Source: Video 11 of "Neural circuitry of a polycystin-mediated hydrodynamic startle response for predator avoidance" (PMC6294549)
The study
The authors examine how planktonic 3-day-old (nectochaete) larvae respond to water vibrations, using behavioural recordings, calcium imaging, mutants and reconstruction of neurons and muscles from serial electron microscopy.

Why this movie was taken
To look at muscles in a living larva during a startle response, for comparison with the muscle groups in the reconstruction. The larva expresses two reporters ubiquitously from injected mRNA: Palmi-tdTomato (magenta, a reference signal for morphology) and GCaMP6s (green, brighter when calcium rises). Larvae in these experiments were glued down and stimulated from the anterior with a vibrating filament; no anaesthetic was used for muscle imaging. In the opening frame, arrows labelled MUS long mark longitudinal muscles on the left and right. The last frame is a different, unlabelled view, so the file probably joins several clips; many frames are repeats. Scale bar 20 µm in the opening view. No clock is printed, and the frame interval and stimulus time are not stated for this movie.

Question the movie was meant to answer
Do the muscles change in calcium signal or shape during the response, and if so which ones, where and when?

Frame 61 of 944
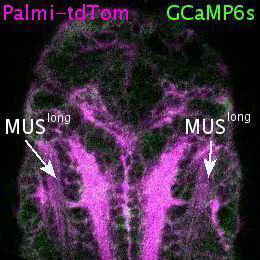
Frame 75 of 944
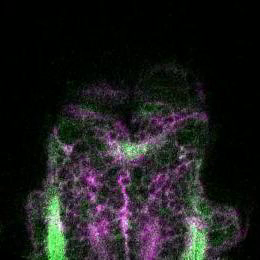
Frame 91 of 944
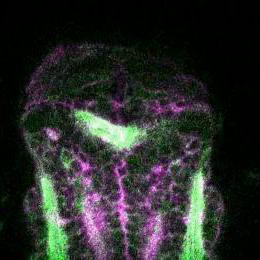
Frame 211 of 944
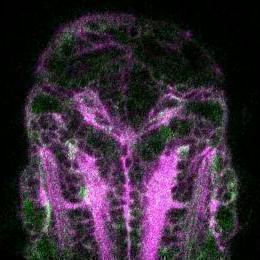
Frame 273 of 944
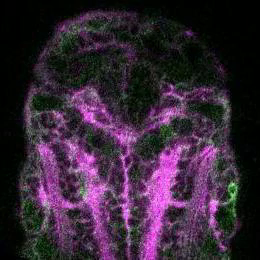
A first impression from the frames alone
Paired ring-like cells beside the front of the cord gain GCaMP6s late and hold it longer than the startle muscles. Seen: a mirror-image pair of compact profiles, each a bright rim around a dimmer centre and several micrometres wide. They are faint or absent at 91, clear at 107, and the right-of-view one is brightest around 133-160. Both are still bright at 187, when the V and the inner longitudinal fibres have mostly dimmed. Known: GCaMP6s is largely excluded from nuclei, so a bright rim with a dim core fits a cell body, although a tubular muscle cut across could look similar. Inference: they may be bilateral motor or premotor neurons, or other cells excited after the fast contraction. Their later, longer course does not simply copy the neighbouring muscles. Entry into the section as the head re-extends could explain the late onset, but less easily the long hold.

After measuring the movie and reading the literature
Paired cells beside nerve cord light in startle
In one worm larva during one startle, two mirror-image cells beside the front of the nerve cord showed raised calcium; they sit where the paper maps a pair of nerve cells thought to stop the swimming cilia, but they could equally be muscle cell bodies.

What cannot be tested comes first: this is one event in one larva in a single optical section, without a cell marker, a traceable axon or a ciliary recording. No identity or cause can be shown.

What is seen is a mirror-image pair of profiles, about 6 µm wide and 52 µm apart, beside the front of the nerve cord after the startle contraction. Both (2 of 2) reach a GCaMP6s/tdTomato ratio of 1.4-1.5 while surrounding tissue stays near 0.6-0.7 from 123 to 183. Each image is repeated about 15 times in the file, leaving only about ten time points.

The first reader's late onset does not hold. The left cell is near its peak in the first usable image, and the earliest images lie in another plane. The long hold survives in a narrow form. Both cells fall to half later in absolute time than the V and longitudinal muscles in the ratio measure (index 7.3 and 7.5 against 3.8-4.6), and this is fairly stable to ROI placement. But the brightest parts of the V and the left longitudinal bundle last to 5.6 and 6.2, and from its own peak each cell decays no more slowly than those measures. Part of the final fall is change of plane.

The best single candidate is the Loop pair, large neurons thought to drive ciliary arrest. The reconstruction places them on the cord at the same level, about 51 µm apart by my measurement, and the paper draws them active in startle through the CM and Rope interneurons. Against this, axochord-mouth and front oblique muscle cell bodies have nearly the same spacing. Clip 2 has a ring-like pair joined to muscle-like fibres that fades with the muscle, and no rise was found in the cells I tried as possible ciliated cells. I put Loop at about 33%, another neuron at 19%, muscle at 40% and pure motion at 8%. Muscle as a broad class is thus slightly likelier than Loop alone, and the neuronal reading is not established.

The paper treats Video 11 as muscle contraction only; the figures I opened contain no trace from these cells. The nearest known result shows an active Loop neuron in 2-day larvae with spontaneous arrests. What would be new is recruitment in startle, a response the wiring already predicts. A z-stack with a Loop marker and simultaneous ciliary imaging would decide.

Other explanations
1. Muscle cell bodies or cross-cut muscle (about 40%). FOR: Fig 7C axochord-mouth and front oblique muscle somas are about 48-50 µm apart at nearly the same level; clip 2's ring-like pair joins fibres heading to the midline at 423-439 and fades with the oblique muscle (half index 3.7 and 3.9 against 3.5); the left longitudinal strip also lasts long (6.2). AGAINST: in ratio, both rings reach half later than V and the longitudinal bundles; reconstructed muscles lie mostly dorsal to motoneuron somas, while the rings adjoin cord somas.
2. Another neuron pair (about 19%): Ser-tr1, whose somas are near Loop's, or musclemotor neurons such as MNsmile. INsplit and motoneuron somas also flank the cord in segments 0-1. Against Ser-tr1: serotonergic activation matches swimming, not arrest.
3. Motion or focus alone (about 8%). FOR: right-hand entry and the late fall accompany plane change. AGAINST: local controls stay at 0.6-0.8 while both profiles reach 1.4-1.5.

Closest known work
Nearest: PMC5531833 (passages read): GCaMP6s reveals the active Loop neuron in 2-day larvae, and other ciliomotor neurons track spontaneous ciliary arrests. Same candidate cell and sensor; differs in age and no startle. 
PMC6294549 (source): predicts Loop recruitment; records head sensory neurons and muscles.
PMC9876572 (passages read): GCaMP6s in spontaneously twitching muscles; startle not resolved to individual muscle groups; nothing on such paired cells in passages read.
PMC12387772 and PMC7017327, passages read: anatomy and review.
Left as new: paired cells beside the front of the cord, with raised calcium in one startle, identity unknown. Five searches made; those on Platynereis circuits, muscles and startle found no trunk-neuron startle recording.

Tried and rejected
Automatic green-minus-red search followed the rings only from 93 to 197; hand-tracked disks used and tested with random shifts. Late onset dropped: plane differs. 'Longer than the startle muscles' narrowed after brightest-pixel muscle measures gave 5.6 and 6.2 and own-peak decay gave no clear difference. Spacing as proof of Loop dropped after Fig 7C. A rise in possible ciliated cells was not found. INrope, INCM and MNant set aside on position.

